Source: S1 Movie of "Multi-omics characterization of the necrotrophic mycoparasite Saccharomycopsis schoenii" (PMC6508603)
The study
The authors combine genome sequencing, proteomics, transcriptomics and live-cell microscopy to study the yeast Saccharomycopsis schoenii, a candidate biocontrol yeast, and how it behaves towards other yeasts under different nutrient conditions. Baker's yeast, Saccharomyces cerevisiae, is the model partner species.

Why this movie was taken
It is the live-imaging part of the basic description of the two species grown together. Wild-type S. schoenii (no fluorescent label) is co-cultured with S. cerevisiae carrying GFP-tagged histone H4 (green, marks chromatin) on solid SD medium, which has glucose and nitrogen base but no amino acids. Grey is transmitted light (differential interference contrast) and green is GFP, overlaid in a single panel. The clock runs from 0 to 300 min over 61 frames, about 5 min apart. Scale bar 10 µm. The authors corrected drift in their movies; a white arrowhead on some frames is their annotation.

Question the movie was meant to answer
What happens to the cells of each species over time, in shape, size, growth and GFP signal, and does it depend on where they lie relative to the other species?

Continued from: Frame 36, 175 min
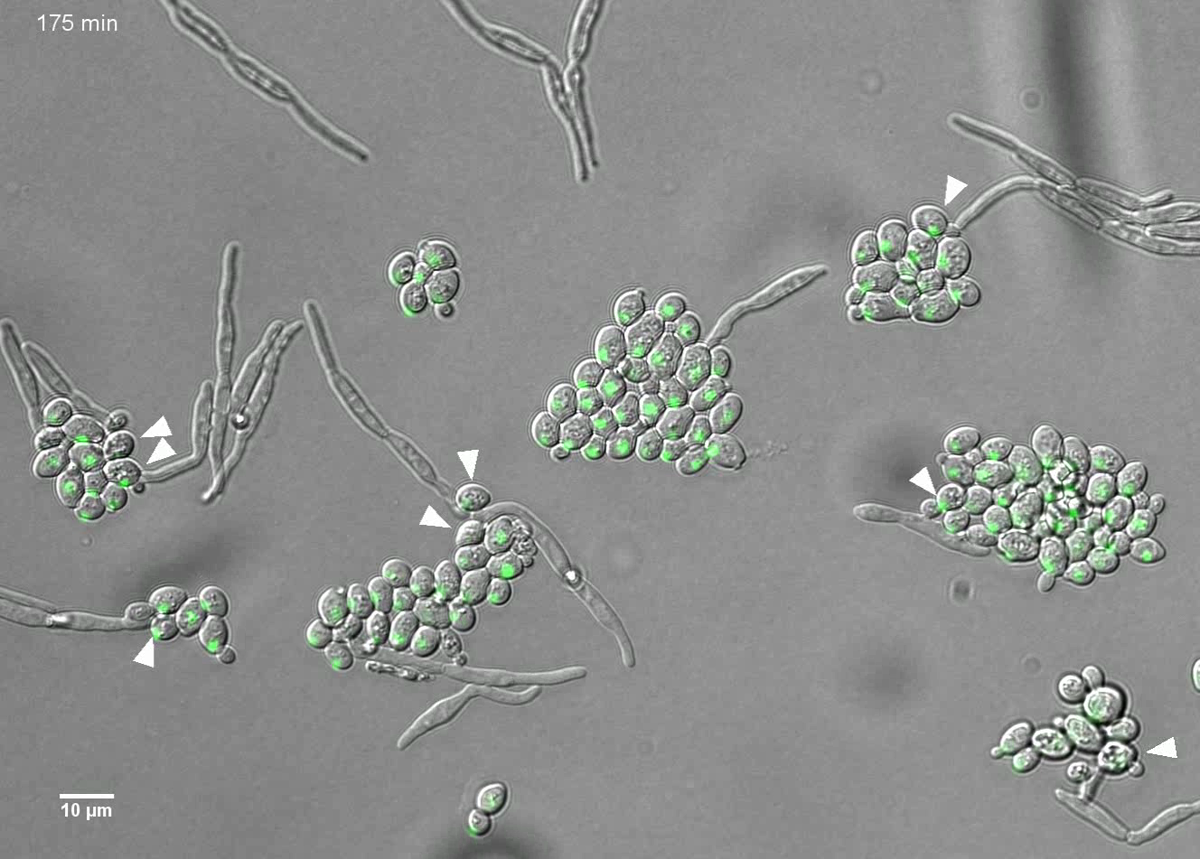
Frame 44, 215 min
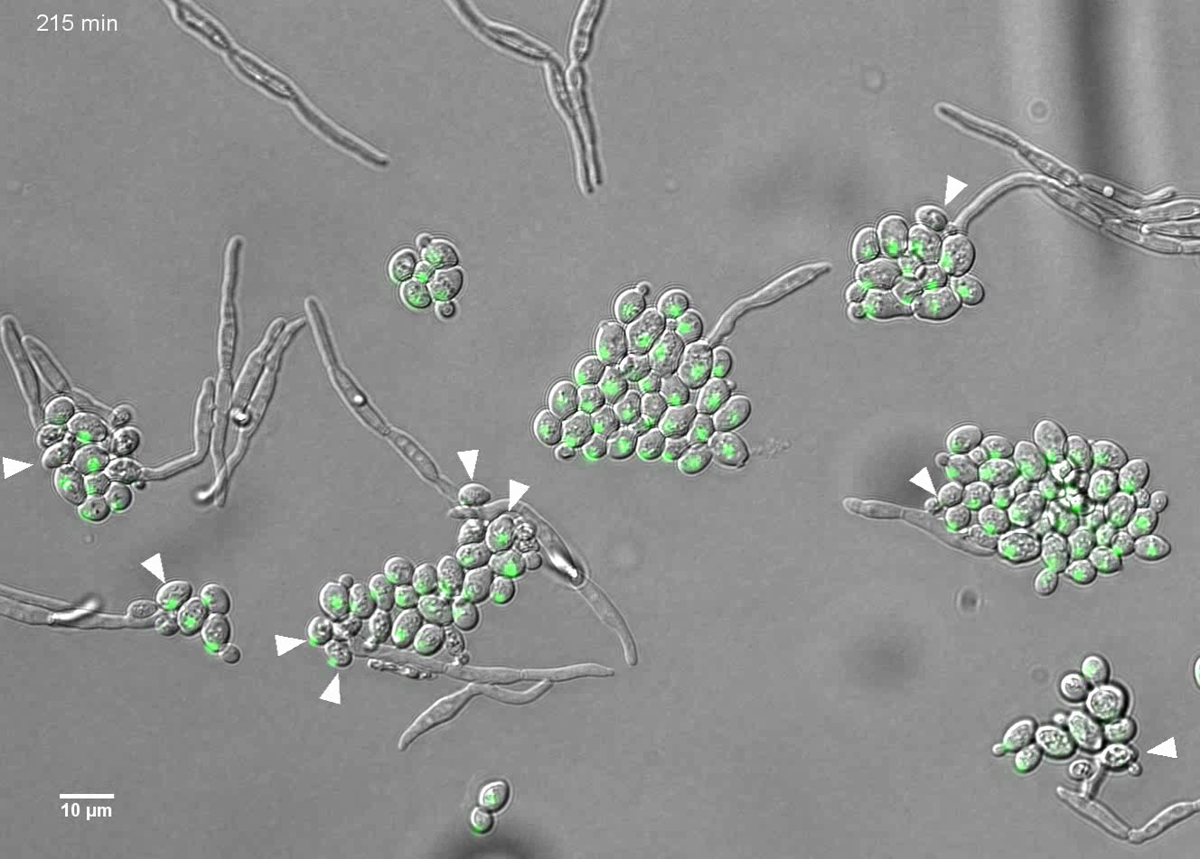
*S. schoenii* is now killing serially, so damage moves from each victim to its neighbours. At the chain tip, the *S. cerevisiae* cell still full at 175 min dimmed and had collapsed by about 195; the arrowhead now marks its upper neighbour, still holding H4-GFP. In the left-edge cluster, the second tip's victim and a newly arrowed cell on the far side have both lost discrete H4-GFP and some volume. In the large cluster, the arrowed cell lost its H4-GFP by about 200 and its small bud, which lies against the predator, shrivelled, so mother and bud probably died together. The two earlier candidates in the first-attacked cluster have also shrunk, while cells at its other end have turned granular.

The upper-right cluster has its first probable kill: the arrowed cell roughened by about 185 min, 10–15 minutes after the curved tip's arrival, then shrank. By contrast, the central cluster shows no clear collapse 80 minutes after contact, so attacker readiness still varies.

Round bodies on several *S. schoenii* filaments have elongated into branches growing out of focus. A tip beside victims gained about 5 µm, against roughly 1–3.5 µm for distant ones, and the large-cluster attacker's outer end, nearly static for three hours, began extending at about 190. Both could reflect feeding.

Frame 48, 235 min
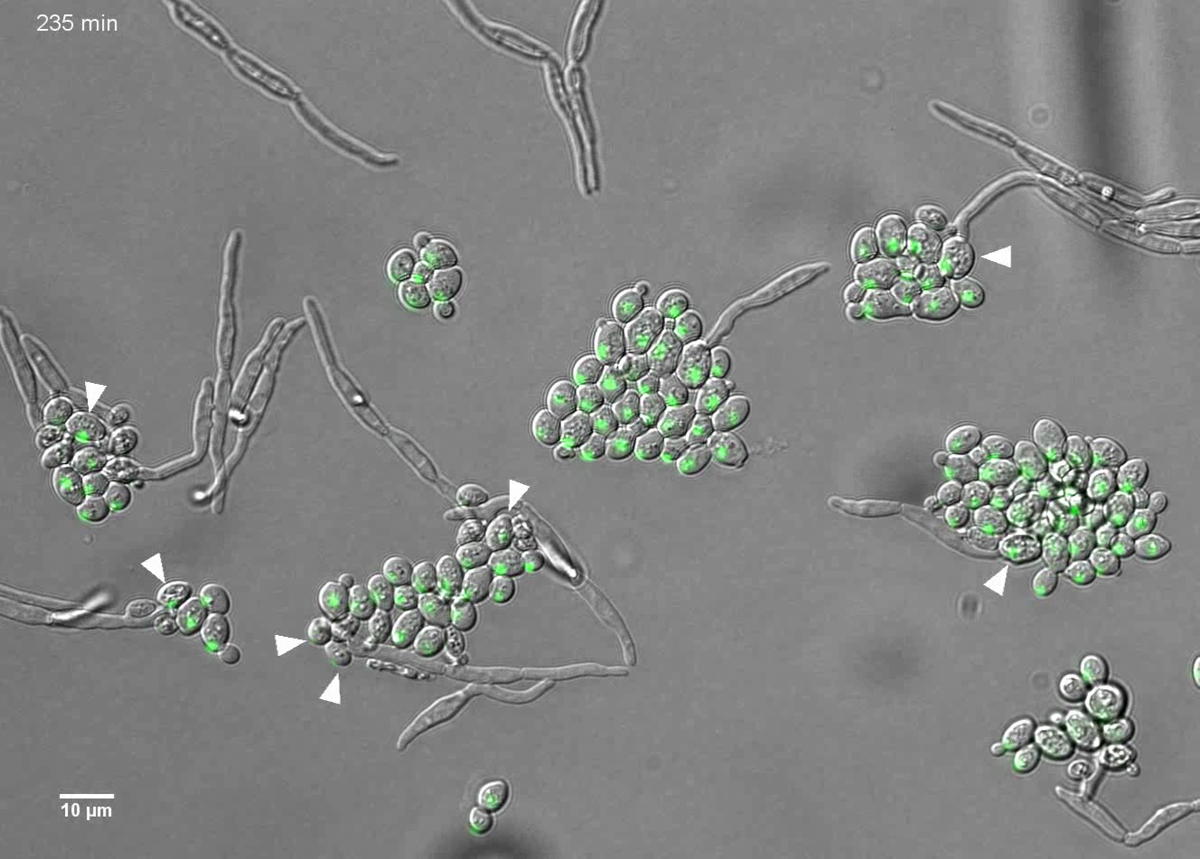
*S. schoenii* continues to kill outward from earlier contacts. At the chain tip, the *S. cerevisiae* cell still full at 215 min has become coarsely mottled and lost much of its discrete H4-GFP, probably the next victim in that series. In the large cluster, the newly arrowed cell at the inner end of the predator, already somewhat rough, is now more coarsely granular, with a weaker nuclear signal but little volume loss, again suggesting internal disorder before collapse. At the far end of the first-attacked cluster, the two arrowed granular cells have become smoother and lost most H4-GFP, one clearly shrinking, as expected if contents leak or are digested. An unmarked cell in the middle of the left-edge cluster and an arrowed one near the first victim have each lost more than half their H4-GFP and may be failing too.

The arrowed cells in the left-edge and upper-right clusters still retain volume and some H4-GFP, so they remain candidates. Even beside the first victim, one *S. cerevisiae* cell divided its H4-GFP into a bud at 225–230 min, so prey keep cycling until they are hit.

*S. schoenii* extended by about 2–3 µm beside victims and roughly 0.5–2 µm at distant tips. The filament at the central cluster shows neither clear growth nor a kill 100 minutes after contact, so some contacting cells may be inactive.

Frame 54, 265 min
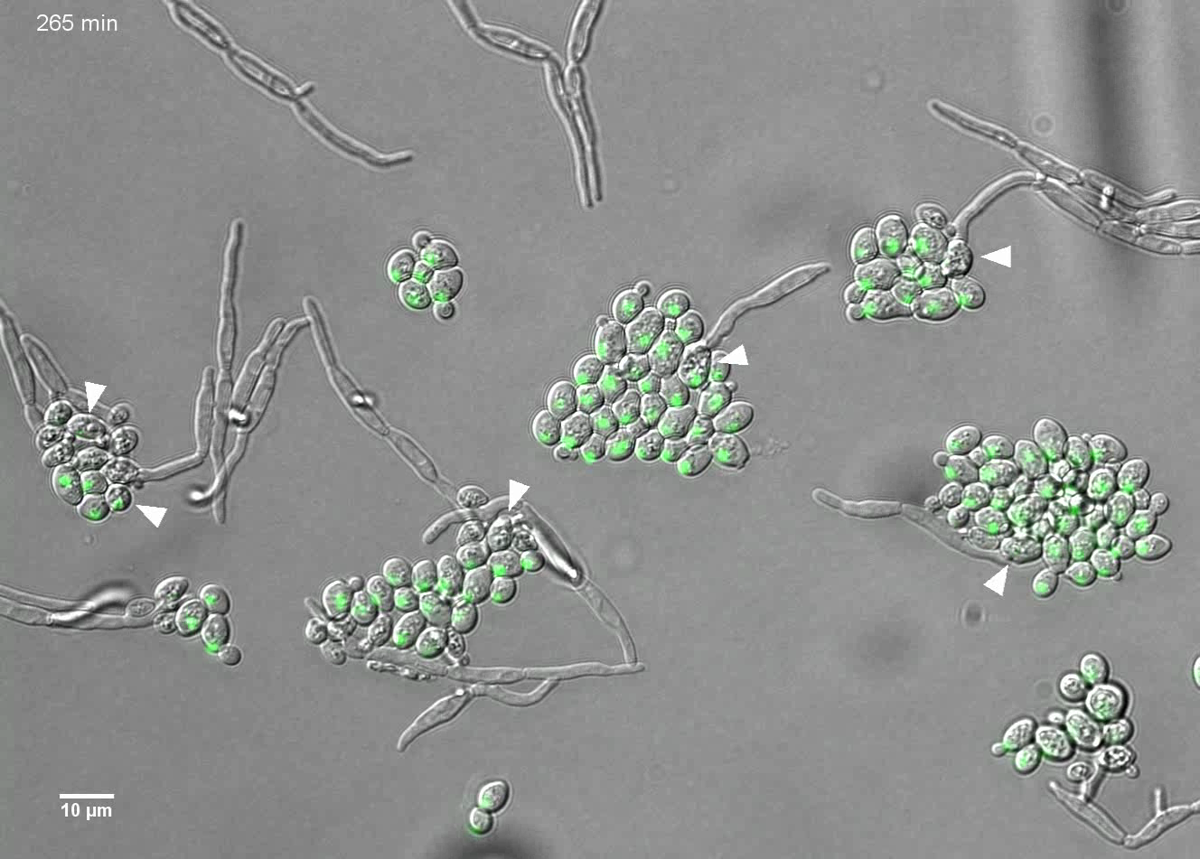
*S. schoenii* has probably made its first kill in the central cluster. The *S. cerevisiae* cell at the filament's tip roughened by about 250 min, nearly two hours after contact, and is now coarsely granular with a much weaker H4-GFP spot. My suggestion that this attacker might be inactive was wrong. It has hardly lengthened, so killing does not require visible elongation.

Four earlier candidates also failed. The unmarked middle cell of the left-edge cluster and the arrowed cell near the first victim both lost their remaining H4-GFP by 240. The arrowed left-edge and upper-right cells roughened around 240–245, and the latter has clearly shrunk and lost its signal. Another left-edge *S. cerevisiae* cell, full at 250, is now mottled but retains H4-GFP. Victims at the chain tip and in the large cluster have become smoother and dimmer, consistent with continuing loss of contents.

*S. schoenii* is also branching, both beside victims and on a distant filament with no prey. Tips gained about 3–5 µm near victims, the curving one in the first-attacked cluster at about 0.2 µm per minute, but only 0.3–3 µm far away, so feeding may now be adding to stored nutrients. The untouched small *S. cerevisiae* groups remain turgid, again favouring contact-dependent killing.

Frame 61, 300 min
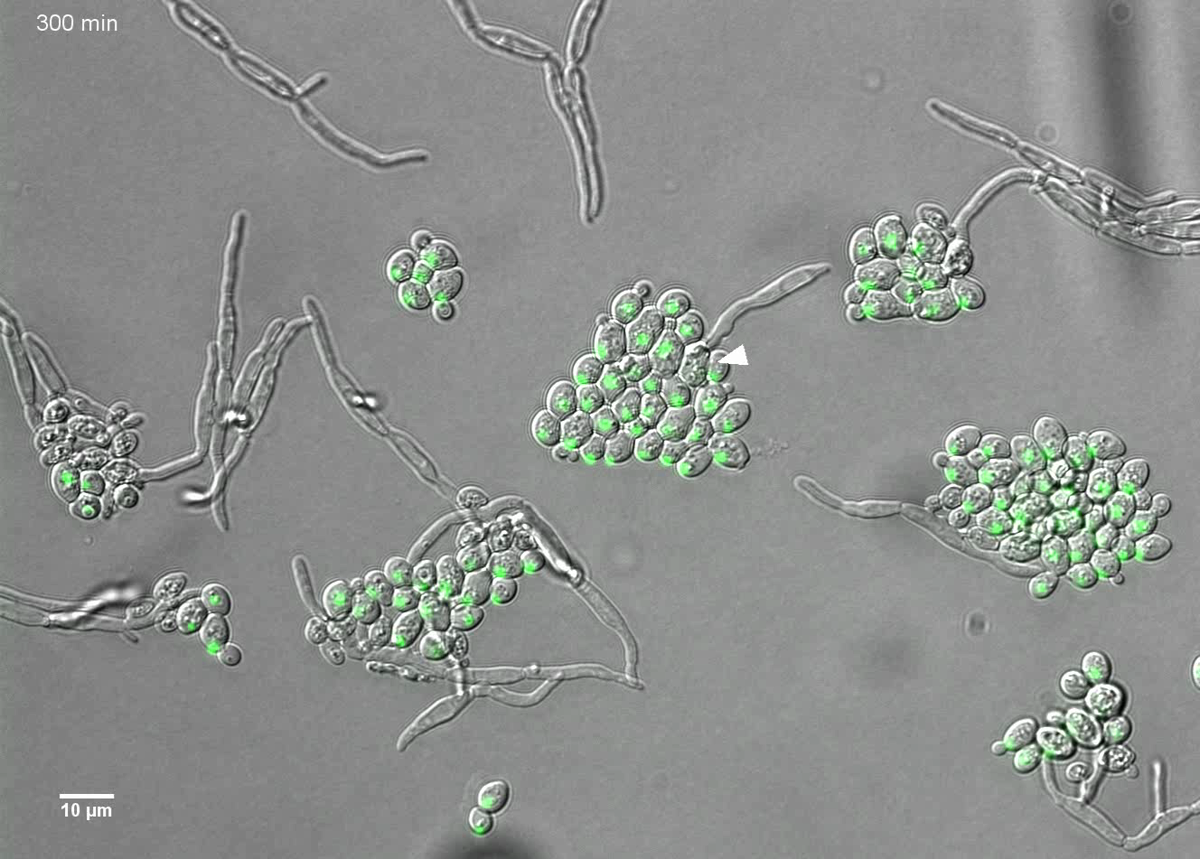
*S. schoenii* ends the movie combining continued killing with faster growth at several prey-contact sites. In the left-edge cluster, the arrowed *S. cerevisiae* cell that was mottled at 265 min has lost most of its discrete H4-GFP, so another kill is probable. Victims in the central and large clusters are smoother and dimmer, consistent with leakage or digestion of their contents.

New *S. schoenii* branches are opening more attack fronts. At the first-attacked cluster and in the lower-right one, they now reach *S. cerevisiae* cells that still hold their H4-GFP and are not yet visibly damaged. Branches from cells with victims extend at about 0.16–0.2 µm per minute, gaining some 5–7 µm, while distant tips gained 3 µm or less and one has almost stopped. Distant tips had managed about 0.12 µm per minute earlier, so they are slowing as fed cells speed up, as expected if reserves run down without prey. The advantage is not universal: the central attacker and the curved filament at the upper-right cluster have killed without lengthening further.

Isolated *S. cerevisiae* remains turgid after 300 minutes, while kills start at contacts and pass to neighbours. That pattern favours local penetration over a diffusing toxin, even though no peg was resolved with confidence.

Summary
*S. schoenii* kills neighbouring *S. cerevisiae* one cell at a time at contact sites, then passes to adjacent prey. *S. cerevisiae* buds and divides from the start, and several *S. schoenii* tips creep forward within the first half hour, before any kill. An *S. cerevisiae* cell pressed against *S. schoenii* failed at 35–45 min, and a second became granular by 60 and shrank by 85. Tip growth sped up from about 50–100 min, and tips or side branches crossed open surface to new prey. Kills spread to several clusters by 135 min, became serial by 215, and began in the central cluster around 250. Victims typically turned granular, shrank and lost discrete H4-GFP, as expected if wall and membrane are breached and chromatin order fails. Penetration pegs, known from other work [PMC11392346], are the probable weapon, but none was resolved with confidence. Untouched *S. cerevisiae* stayed turgid, and some kept budding. *S. schoenii* also grew and branched away from prey, probably on reserves. After about 200 min distant tips slowed while several fed cells sped up, so feeding probably contributes.

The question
The movie answers clearly that *S. cerevisiae* fate depends on position. Cells touching *S. schoenii*, or beside earlier victims, become granular, shrink and lose organized H4-GFP (45–60, 135, 155, 175, 215, 240 and 300 min), whereas isolated groups stay full and keep their signal through 300 min. Contact does not kill at once, some touching cells survived to the end, and prey beside victims still divided until hit.

For *S. schoenii*, the answer is partial. Cells elongate and branch both near and far from prey, at similar rates of about 0.12–0.15 µm per minute between 95 and 175 min. Late branches near victims reach 0.16–0.2, against under 0.1 at distant tips, but some killers do not lengthen, and no prey-free control is shown. Mechanism, nutrient transfer and the role of the medium remain unanswered.

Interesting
1. Attack delay varies widely. Most advancing tips and branches killed about 10–30 min after contact, whereas flank contacts or stalled tips took 35 min to two hours. Pegs usually form from polarized growth sites in other work [PMC11392346], so an active tip may be ready to attack. The variation is fairly certain, its cause is not. Test with a polarity marker and a reporter for an attack-induced gene, with and without methionine.

2. Some victims lose internal order and H4-GFP well before volume; others lose their remaining signal within five minutes. This could mean slow or fast leaks, or injected enzymes acting first. The sequence is moderately certain, although focus affects texture and signal. Test with propidium iodide plus vacuole and cytosol markers at faster frame rates.

3. Some *S. schoenii* growth points at prey: a chain tip crossed a gap of about 5 µm, a side branch arose on the flank facing a cluster, and tips curved into others. Prey-derived nutrients might guide them, but confidence is low, since a tip without nearby prey also curved. Test by comparing tip angles and branch sites around live prey, beads and amino-acid point sources.

